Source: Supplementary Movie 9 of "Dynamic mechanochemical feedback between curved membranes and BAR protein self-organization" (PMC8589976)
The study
The authors use a cell-free system and modelling to ask how Amphiphysin, a curved BAR-domain protein that binds membranes, interacts with membranes that are already curved. A synthetic supported lipid bilayer on an elastic silicone (PDMS) sheet is slowly stretched by 5–8% and released; the lateral compression pushes excess lipid out of the flat bilayer as tubes and buds.

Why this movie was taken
It follows tubes and buds made this way before and after purified human Amphiphysin 1 is gently injected into the buffer above (0.5 µM nominal). Left: fluorescent lipid (rhodamine-labelled). Right: the same field, fluorescent Amphiphysin (Alexa 488). The fluid bilayer lies inside the hexagon, with a lipid monolayer outside it. Insets enlarge the green and magenta squares. Spinning-disk confocal, focused by hand slightly above the bilayer, one image per second; the printed clock runs from 0 to 105 s. The exact injection time is not stated. Scale bar 5 µm.

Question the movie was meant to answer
When and where does Amphiphysin signal appear, and does the shape of the tubes and buds change over time, and if so how?

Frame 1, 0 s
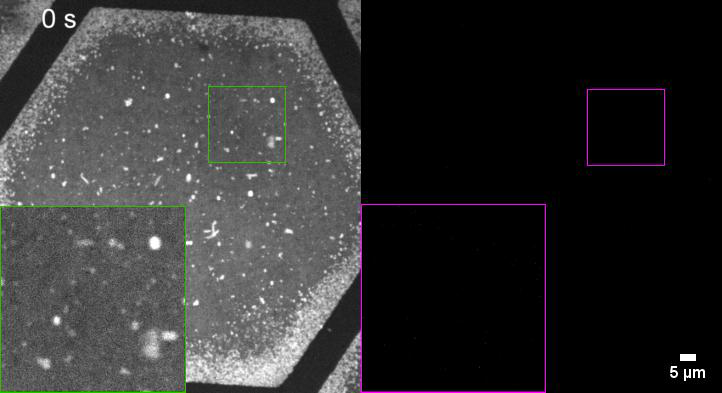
The membrane has already been reshaped by mechanics alone, and no Amphiphysin is detectable on it yet. The fluid bilayer adheres to the silicone sheet; when the stretched sheet relaxes, the bilayer has more lipid than flat area to hold it, so the excess leaves the plane as tubes and buds. The rhodamine-lipid signal shows many compact, round structures and fewer elongated ones, including a branched cluster near the middle of the bilayer, scattered over an even sheet. Some of the spots may be tubes too short to resolve, or seen end-on. Lipid is denser and speckled along the bilayer margin, probably accumulated or less well-spread membrane.

Human Amphiphysin 1 forms crescent-shaped dimers. In other work, their concave, positively charged face binds anionic lipid and their N-terminal amphipathic helices insert into the leaflet; at low density they favour curved membrane, and at high density they scaffold and form tubes. In cells, this serves clathrin-mediated endocytosis. The experiment asks whether the protein, arriving from the buffer, goes first to the pre-curved tubes and buds, and whether its binding then remodels them. The dark Amphiphysin channel, in field and inset, makes this a baseline of lipid shapes without detectable protein.

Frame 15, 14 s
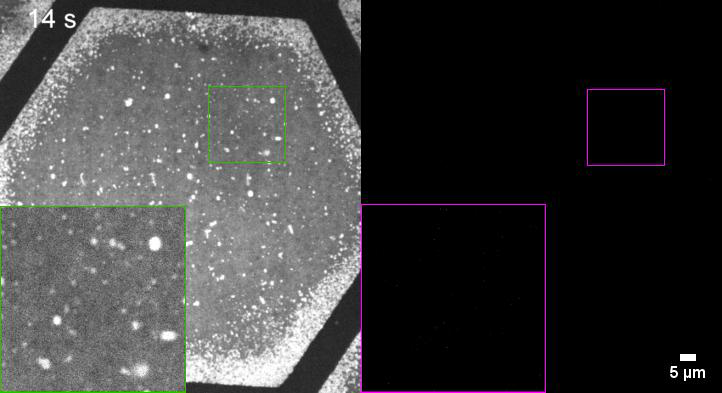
The tubes keep moving with no detectable Amphiphysin on them, so this interval shows how the bare lipid behaves. The elongated structures swing and bend from second to second while most compact buds hold their positions. This fits flexible tubes, probably anchored to the bilayer at one end and jostled by thermal motion. The central cluster rearranges repeatedly, so what I called branched may be several neighbouring tubes overlapping in projection. A diffuse structure in the enlarged region also shifts, fades and reappears, as a floppy protrusion moving in and out of the focal plane would.

By 12–14 s the cluster looks like shorter pieces, but the flat bilayer brightens at the same time, so a focus shift toward it could explain this; I would not call it tube shortening. Amphiphysin either has not arrived or is bound below detection. Any later loss of this mobility, or lasting change in shape, can be judged against this baseline.

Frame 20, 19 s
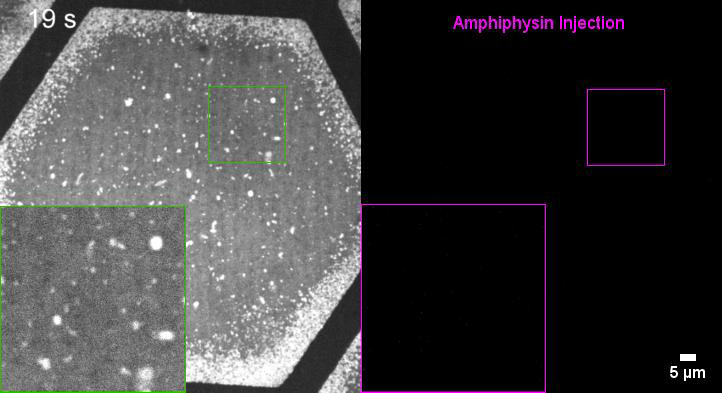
Amphiphysin is now being injected, marked from 16 s, but none is yet detectable on the membrane, so the tubes are still behaving as bare lipid. The protein probably has to mix through the buffer and diffuse across the still layer above the bilayer; sparse binding below detection is also possible.

The tubes stay flexible. One left of centre swings from upright to nearly flat by 17 s, while most compact buds keep their places. In the enlarged region, a compact spot becomes a short rod by 19 s, which supports the earlier idea that some spots are tubes seen end-on, although it could be growth. The central cluster shows longer pieces again at 15 s, so its earlier apparent shortening was not lasting.

The lipid signal drops at 17 s and largely recovers by 19 s, in bilayer and surrounding monolayer alike. Such a brief, field-wide dip fits an optical or focus disturbance, probably from the injection, rather than lipid loss.

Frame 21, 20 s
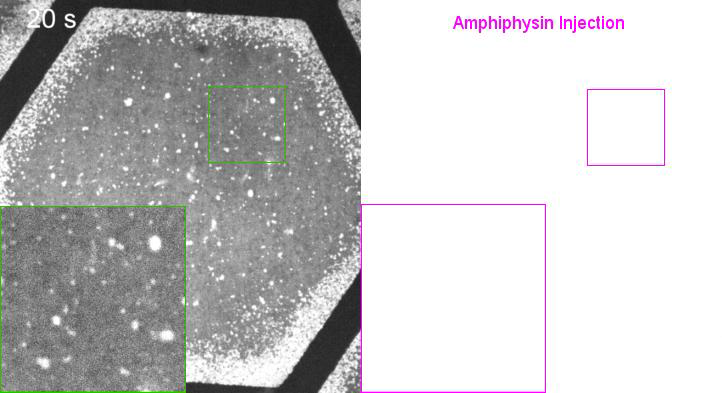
Nothing about Amphiphysin on the membrane can be read at this moment, because its channel goes from dark to fully saturated within one second, equally over bilayer, monolayer and the lipid-free surroundings. Binding should instead pick out tubes and buds. A plume of unmixed fluorescent protein could in principle light the whole field, but such an abrupt, structureless jump is at least as well explained by stray light or a detector fault during injection. The lipid channel shows no matching flash.

The lipid structures show no sign of remodelling. Most compact buds keep their places and shapes, while several tubes, including those in the central cluster, look fainter or shorter. In the enlarged region a diffuse protrusion shifts toward the edge of the inset. These changes match the earlier thermal swinging and focus drift. Amphiphysin's preference for curved membrane can be judged only once the background clears.

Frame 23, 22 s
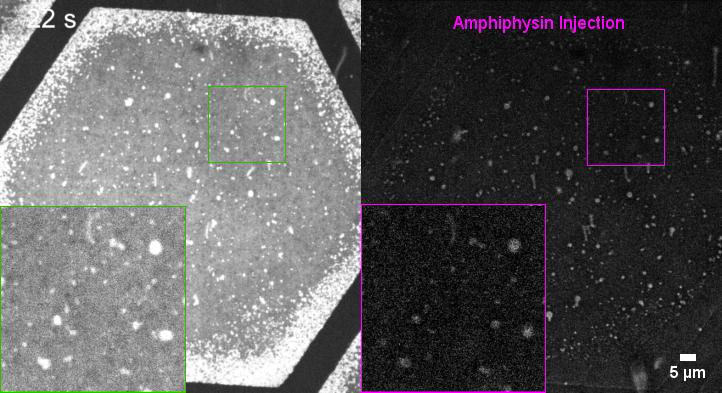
Amphiphysin is now on the membrane and concentrates on the pre-curved structures. By 22 s its signal marks many buds and tubes while the flat bilayer stays nearly as dark as the lipid-free gap, and the curved tube in the enlarged region appears in both channels. The same lipid structures gave no such signal before injection, so rhodamine bleed-through is unlikely. This fits curvature-favoured binding, although a tube or bud also stacks more membrane per pixel than a flat sheet. The lipid-dense margin carries comparatively little signal, so the protein is not simply following lipid brightness. Binding onset is hidden by the saturation at 20–21 s, which vanishes within a second and leaves dark buffer; that is too abrupt for a mixing plume and favours stray light or a detector artefact.

No remodelling is evident yet: compact buds stay round and in place, and tubes blurred at 21 s reappear as thin rods at 22 s, probably from swinging and refocusing. A long lipid filament that lies over the lipid-free gap beside the upper right margin at 21 s, absent at 19 s, appeared too quickly for growth; injection flow probably flipped or carried it there. Initial coverage is probably still too sparse to reshape the buds.

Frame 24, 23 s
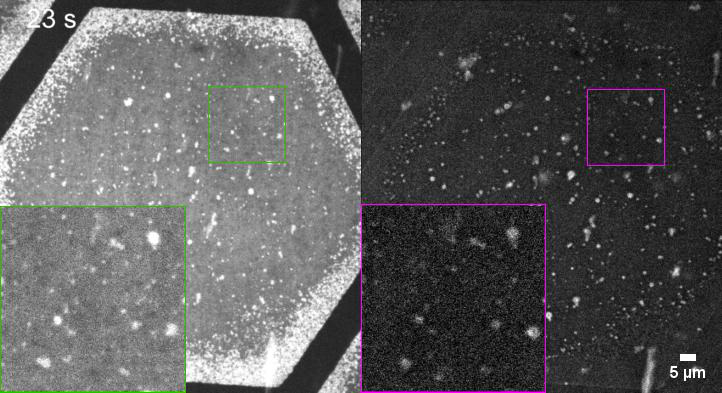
Amphiphysin is accumulating on the membrane's pre-curved structures. Between 22 and 23 s many buds brighten in its channel, including several in the enlarged region, while the rhodamine-lipid signal shows no matching rise. This fits more protein binding to existing buds, although refocusing could contribute. The flat bilayer brightens no more than the lipid-free gap around it, so dissolved protein probably accounts for much of that rise.

Not all the protein signal need be on buds. Irregular patches on the upper left shift or appear within a second with little clear lipid counterpart, so they may be drifting protein clumps or out-of-focus material. A large elongated structure at the lower margin sharpens in both channels. Lipid showed nothing there at 20–22 s, so it is probably a coated filament moved into view or focus by the injection flow, not one grown in place.

The first hint of a shape change is in the enlarged region: the brightest bud shifts from the place it held throughout the bare-lipid period and shows a faint, short tail in Amphiphysin. One frame cannot separate a new tail from a neck tilting into view. The curved tube beside it blurs in both channels, suggesting that it moved or left focus, and most compact buds hold their positions.

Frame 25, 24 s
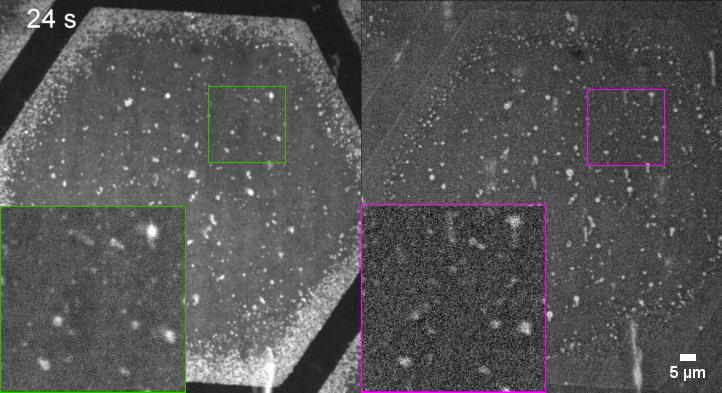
Amphiphysin-coated buds are now showing tails that they lacked as bare lipid. In the enlarged region the brightest bud has moved about 1.5 µm from its former resting place and a short tail joins it to that place, while the large bud near the centre of the bilayer shows a stub of its own in Amphiphysin. Over the first 19 s the enlarged bud stayed round and still, at a similar lipid brightness, so this exceeds the bare-lipid motion. It may be the start of tubulation, with membrane drawn out at the neck, although short necks previously hidden beneath upright buds could also have tilted into view.

The coated tubes still move freely. Amphiphysin shows thin streaks at several sites and a more continuous line through the central cluster. The tube blurred at 23 s reappears in the enlarged region, slanted in lipid but more upright in Amphiphysin; if these are the same tube, it probably swung between the two exposures, so the bound protein has not visibly stiffened it. I would not call the streaks new growth, because lipid dims everywhere, as a focus change would cause.

Amphiphysin signal also rises diffusely inside and outside the hexagon, which fits more dissolved protein or background. The irregular upper-left patch disappears, supporting a drifting clump or out-of-focus material.

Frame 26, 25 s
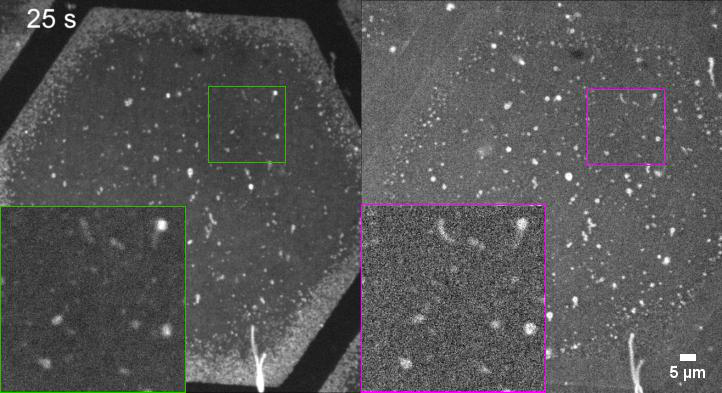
Amphiphysin now outlines whole tubes, which are still flexible. In the enlarged region, it traces a hooked tube and a curved tail from the brightest bud; lipid shows both more faintly, so these are coated membrane rather than protein alone. The large protrusion at the lower margin resolves in both channels into a long, thin tube with a second arm near its base, either a true branch or two overlapping tubes. Its lipid was only a short, blurred stub at 24 s, but Amphiphysin already showed a longer structure, so it probably came into focus rather than grew within a second.

The flat bilayer and margin dim in lipid while raised tubes sharpen, as upward refocusing would cause. Amphiphysin signal rises diffusely beyond the bilayer too, probably from dissolved protein, and bright spots there lacking lipid counterparts may be protein clumps. Many buds are brighter as well, but focus and background contribute. Most buds persist, and lasting remodelling remains unproven.

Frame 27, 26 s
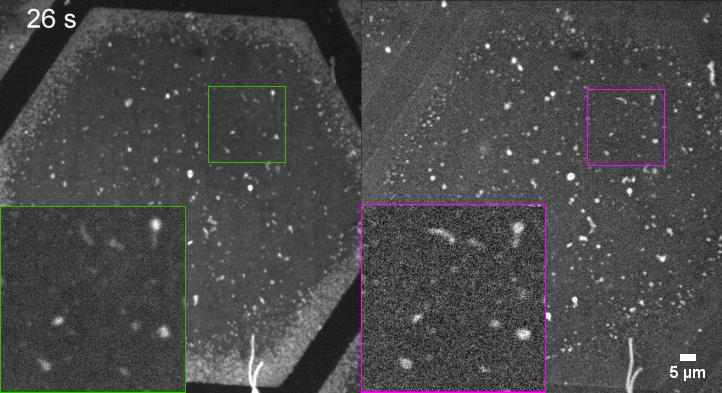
Amphiphysin stays on the buds and tubes while the diffuse signal around them falls, both inside the hexagon and beyond it. Protein still dissolved in the buffer, and now mixing or diluting, could explain this, although a change in background light is possible. The buds do not fade with it, so most of their signal is probably membrane-bound protein.

The coated tubes remain flexible. In the enlarged region, the hooked tube lies nearly flat in Amphiphysin but is still upright in lipid, so it probably swung between the two exposures. The tail of the brightest bud straightens and persists in both channels, with bud and tail together spanning about 4 µm. In the central cluster, Amphiphysin joins separate pieces into a kinked line beside a compact rod, as tubes turning into focus would. At the lower margin, the second arm bends away from the long filament and stays close to it only near the base, which suits a branch or shared anchor, although the whole structure also shifts sideways.

Most compact buds persist without tails. The tailed bud already differs from its bare, round and stationary state, so remodelling may have begun there, although tilting of a neck into view is not excluded.

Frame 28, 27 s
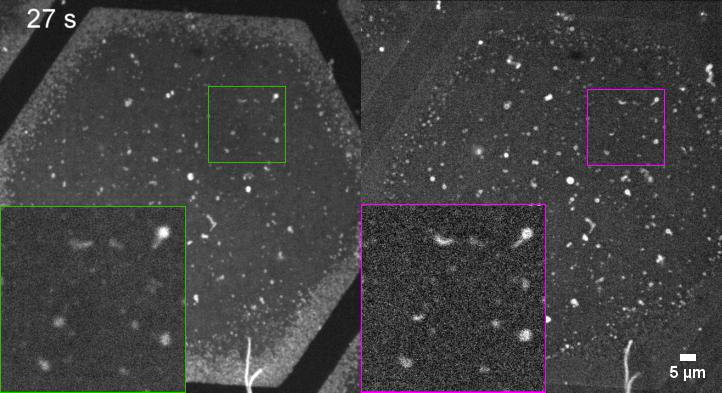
Amphiphysin-coated tubes and tailed buds are swinging on their anchors, and the two channels now agree better on where they lie. In the enlarged region, lipid shows the hooked tube nearly flat, as Amphiphysin did a second earlier. This supports a swing between exposures, rather than protein on separate membrane. The brightest bud moves sideways by more than a micrometre while the far end of its tail stays in place, so the bud is the mobile head of a short stalk tethered to the bilayer. The central cluster's kinked line is now continuous in lipid too, so Amphiphysin was tracing a real tube.

Left of the enlarged region, a bright coated particle meets a fixed bud. It came in beside the bud at 25 s and has since moved over it, carrying lipid as well as Amphiphysin, so it is probably a loose vesicle or a long-tethered bud passing by, not a second fixed bud fusing with the first.

The diffuse protein signal falls further while most coated structures remain bright, again favouring membrane-bound protein on them. A hazy spot brightening without a clear lipid counterpart is probably a drifting clump. Only a few buds show tails; most remain compact.

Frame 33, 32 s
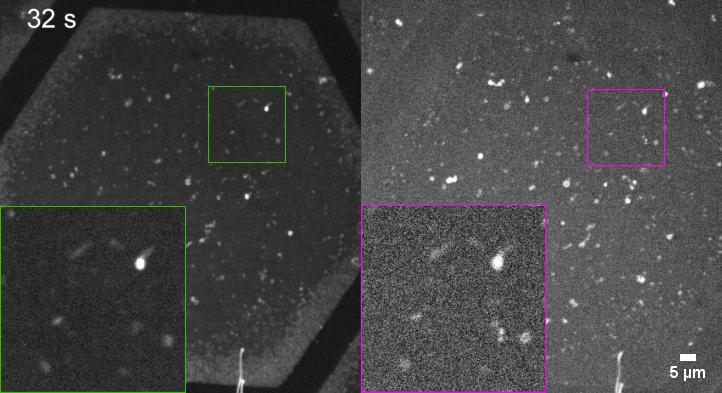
Amphiphysin remains bound to flexible membrane, and tailed buds are now pivoting on their tethers. In the enlarged region, the brightest bud swings about half a turn around the far end of its tail, which stays almost in place; by 31–32 s bud and tail have swapped sides in both channels. Bud and stalk together still span about 4 µm, so the stalk has not clearly lengthened since it appeared. The large bud near the centre of the bilayer behaves alike: a short tail is visible in lipid as well as Amphiphysin by 28–30 s, and the bud then swings below its anchor. A second round bud has thus acquired a stalk since the protein arrived.

The hooked tube straightens into a faint slanted rod, and the central cluster separates into shorter pieces. Early fragmentation is possible, but the bare cluster looked similarly broken before. The bright particle that met a bud at 27 s has moved on past it, so it was only passing.

By 32 s, diffuse Amphiphysin signal rises inside and outside the hexagon while lipid dims everywhere. Upward refocusing into the protein solution, or more dissolved protein plus a focus shift, could explain this, along with the loss of many marginal spots. Tails on two buds suggest remodelling, but not yet sustained growth.

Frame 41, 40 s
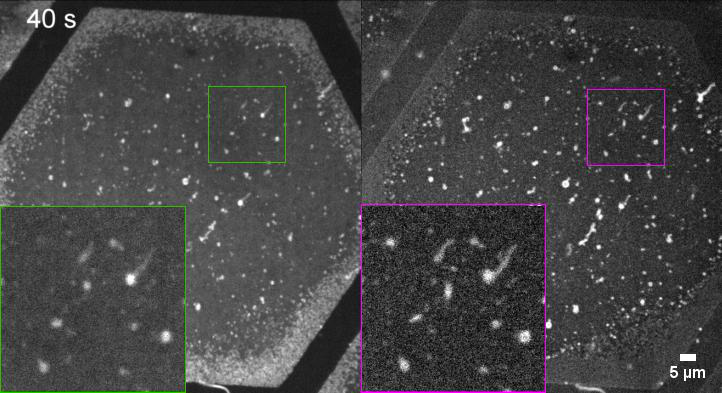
Amphiphysin-coated stalks are now lengthening at several buds, so remodelling is under way. In the enlarged region, bud and stalk together grow from about 4 to 6–7 µm while the anchored end stays in place and the head becomes slightly smaller. The central tailed bud grows from about 3 to 6 µm in the same way, and a bud left of the enlarged region puts out a first short tail, in Amphiphysin, from about 37 s. Tilting adds uncertainty, but the growth continues from 36 to 40 s at nearly constant focus and is shared by separate buds. The likeliest source is membrane held in the head, drawn into the narrower stalk that the protein favours. The enlarged stalk also stands out more, relative to its bud, in Amphiphysin than in lipid, which fits enrichment on the thin neck, although detector saturation at the bud could exaggerate it.

Spots along the inner edge of the lipid-dense margin acquire clear Amphiphysin signal, while the speckled lipid farther out stays weak; refocusing toward the bilayer explains part of this. By 39–40 s the dissolved-protein haze fades, yet buds and tubes keep their signal.

The central cluster's pieces rejoin into a line from 36 s, so it had not fragmented. The large filament at the lower margin swings from upright to nearly flat. Coated membrane thus remains flexible while it elongates.

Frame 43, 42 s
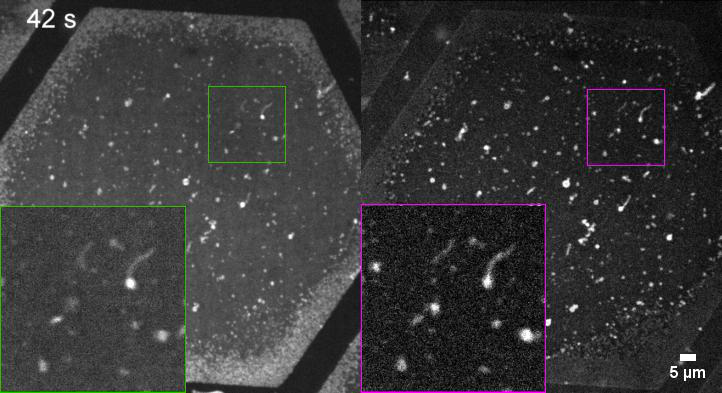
Amphiphysin-coated membrane is still flexible about 20 s after signal first appeared, and the tethered bud's lengthening stalk now bends along its length rather than only swinging. In the enlarged region it goes from nearly straight to kinked at 41 s, then to a smooth curve at 42 s that lipid also shows. A fully rigid protein scaffold would resist such rapid bending, so coverage is probably still sparse or unevenly assembled, although curvature could also be built into a stiffer tube that is turning. Bud and stalk now span about 7 µm, nearly twice their length at 26–32 s, and the head keeps shrinking.

A small coated spot travels steadily away from the stalk through the enlarged region, changing between a spot and a short rod. It carries lipid as well as Amphiphysin, so it is probably a loose vesicle or fragment rather than an anchored bud.

The central cluster folds from a line into a compact zigzag, partly broken in lipid. Early coiling or beading is possible, but it has rearranged like this before.

The diffuse Amphiphysin signal falls inside and outside the hexagon while buds and stalk stay bright, again indicating bound protein. Elongation is slow and limited to a few buds; most stay compact.

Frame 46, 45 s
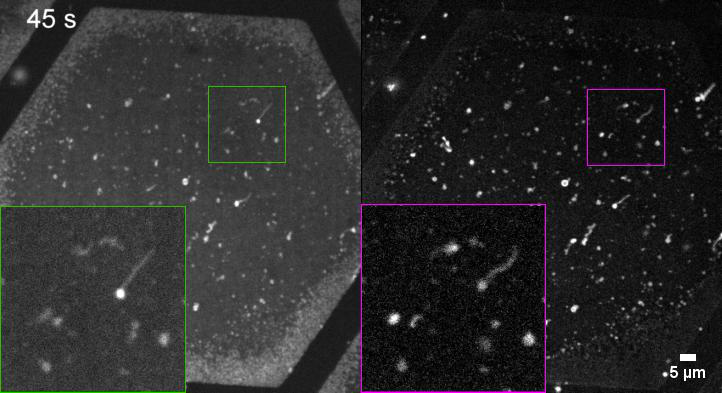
Amphiphysin-coated membrane keeps bending in less than a second while it goes on lengthening. In the enlarged region, the tethered bud's stalk straightens in Amphiphysin at 44 s, then in lipid at 45 s, when Amphiphysin already shows an S-curve. If it is one tube caught in successive exposures, it has flexed both ways, which makes a stiff, built-in curve less likely and weakly assembled coverage more likely. Bud and stalk now span about 8–9 µm, roughly twice the length at 26–32 s, with a smaller head, so this is sustained growth rather than swinging. The bud dims only in Amphiphysin at 45 s, more likely from tilting or defocus than unbinding. The central tailed bud also keeps its stalk, at about 7 µm, and the newer tail left of the enlarged region is now visible in lipid too.

The central cluster looks like separate beads at 44 s but rejoins into a kinked rod by 45 s, so the protein had not cut it. A bud near the cluster shows a bright Amphiphysin rim around a darker centre, as expected for protein coating a bud wide enough to resolve.

A hazy particle drifting outside the bilayer carries both signals, unlike the earlier lipid-poor clumps, so it may be a loose, coated membrane fragment. Dissolved-protein haze falls further.

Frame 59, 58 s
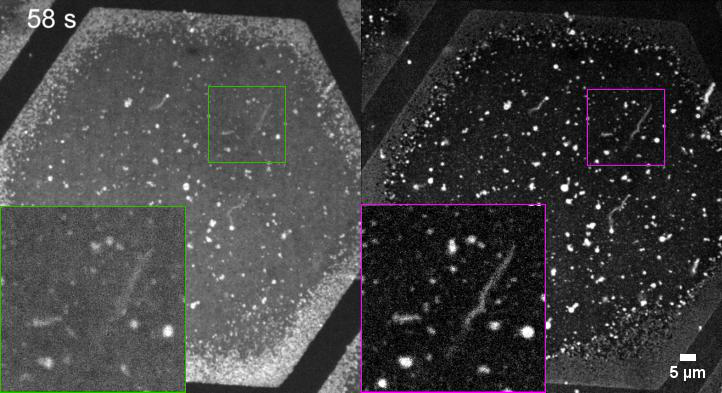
Amphiphysin-coated buds are being used up as their stalks lengthen into tubes. In the enlarged region, the stalk's far end stays nearly in place while its bud shrinks: by 52–54 s the bud is small, then hook-shaped, on a longer, bent stalk, and by 56–58 s a thin tube of about 14 µm, more than one and a half times its length at 45 s, remains with no bright head in either channel. The bud's membrane has probably been drawn into the tube as bound protein favours narrow curvature. The fading tip at 58 s might still hide a defocused remnant.

Other buds convert at other stages. The tailed bud near the centre of the bilayer roughly doubles in length, to about 14–15 µm, but keeps a bright head in both channels at 58 s. Left of the enlarged region, a tail grows from about 3 to 7 µm out of a bud that stays put and dims, and a large compact bud left of centre shows a short Amphiphysin-marked tail. By contrast, the hooked tube in the enlarged region is a compact spot from about 52 s, so it may have retracted or stood upright.

The growing tubes still bend, so coverage need not be rigid to drive elongation. Many small Amphiphysin spots also appear across the bilayer and along its margin; some may be newly coated sites, but refocusing contributes. Most buds stay compact.

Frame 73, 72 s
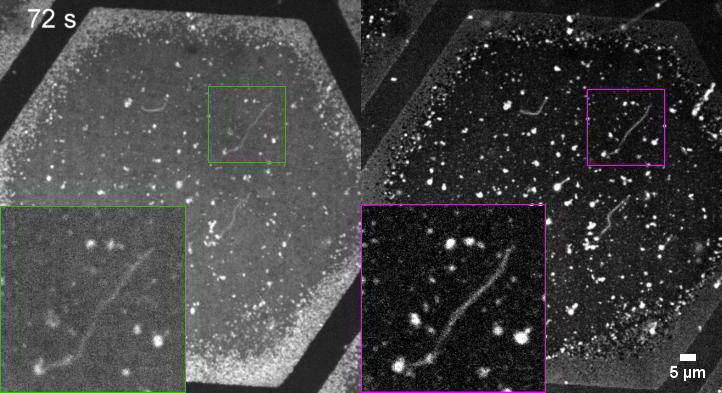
Amphiphysin-coated membrane keeps elongating, and the former tethered bud now looks like a fully converted tube. In the enlarged region, its upper end stays nearly in place while the visible tube lengthens to about 20 µm, mostly by about 65 s, and then changes little. Some of the gain is the tip coming into focus, but both channels now trace almost the whole tube without a bulbous head, which weakens the hidden-remnant explanation from 58 s. The bright bud at its lower tip was already there, so overlap or contact is likelier than a regrown head.

The central tube follows later: its head is still bright at 60–64 s, dwindles by 68–70 s and is no longer distinct by 72 s, while the tube reaches about 20 µm. Its tip then lies beside the bright central cluster, which could mask a remnant. The tube left of the enlarged region grows from about 7 to 11 µm and becomes L-shaped. The large compact bud left of centre keeps its head while its Amphiphysin-marked tail becomes longer and visible in lipid, probably an early step in conversion. Lipid stored in buds may supply the narrow tubes, although inflow from the bilayer cannot be excluded.

The long tube still kinks and straightens, so any scaffold remains bendable or incomplete. Most buds stay compact.

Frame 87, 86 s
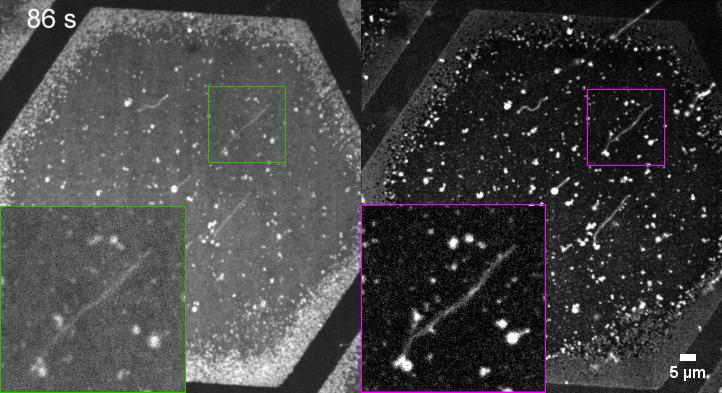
Conversion is now proceeding at different stages side by side: tubes that have lost their bud have stopped lengthening visibly, while a bud still holding lipid keeps feeding out a tail. Left of centre, the coated bud's tail keeps its far end in place while the head moves away from it. By 86 s the tail is modestly longer and clear in both channels, on a still-bright, rounder bud. This supports my earlier reading of an early conversion step, although some of the length could come from tilting. In the enlarged region, a compact bud shows a short Amphiphysin-marked tail that changes direction, perhaps another early case.

The long converted tube keeps its upper end and approximate length. Its lower part fades at 77–79 s but returns by 81 s, so it probably left focus rather than shrank. Its growth may have stalled because its stored lipid is spent.

Amphiphysin has not visibly stiffened these tubes: the one to the left changes from L-shaped to wavy, and the central one straightens, then hooks.

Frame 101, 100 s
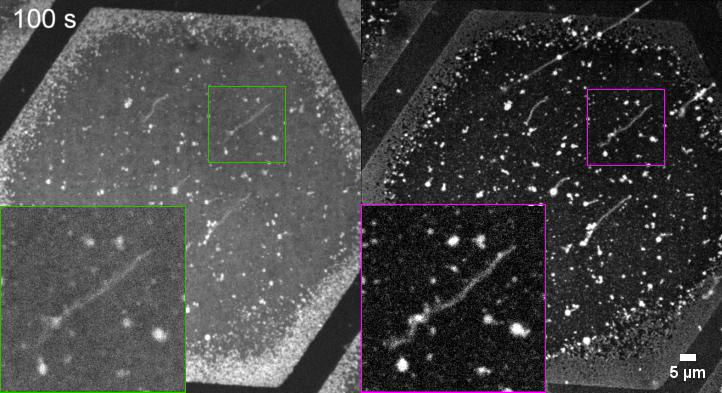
Elongation has mostly paused, while the Amphiphysin-coated tubes stay flexible. In the enlarged region, the long tube keeps its upper end and approximate length. Its lower tip swings away from the bright bud, which stays behind in both channels by 100 s; the two therefore only overlapped or touched, supporting a fully converted, headless tube. The tube's stable length fits exhausted stored lipid, or a balance between curvature-driven pulling and membrane tension. The tubes to its left and near the centre still bend, so any scaffold remains incomplete or bendable.

The tailed bud left of centre keeps its head; its tail curves and looks slightly longer only at 100 s, which tilting could explain. The short-tailed bud in the enlarged region mainly swivels. Conversion is therefore slow and uneven.

A long, beaded Amphiphysin thread, already present at the upper margin by about 76 s, now reaches farther across it. Lipid shows a faint ridge in register with it over the dark, lipid-free gap, and one of its beads there, so it is probably a coated membrane filament rather than protein alone. It enters from outside the field and its source is unseen, so drift into focus is likelier than growth from this bilayer.

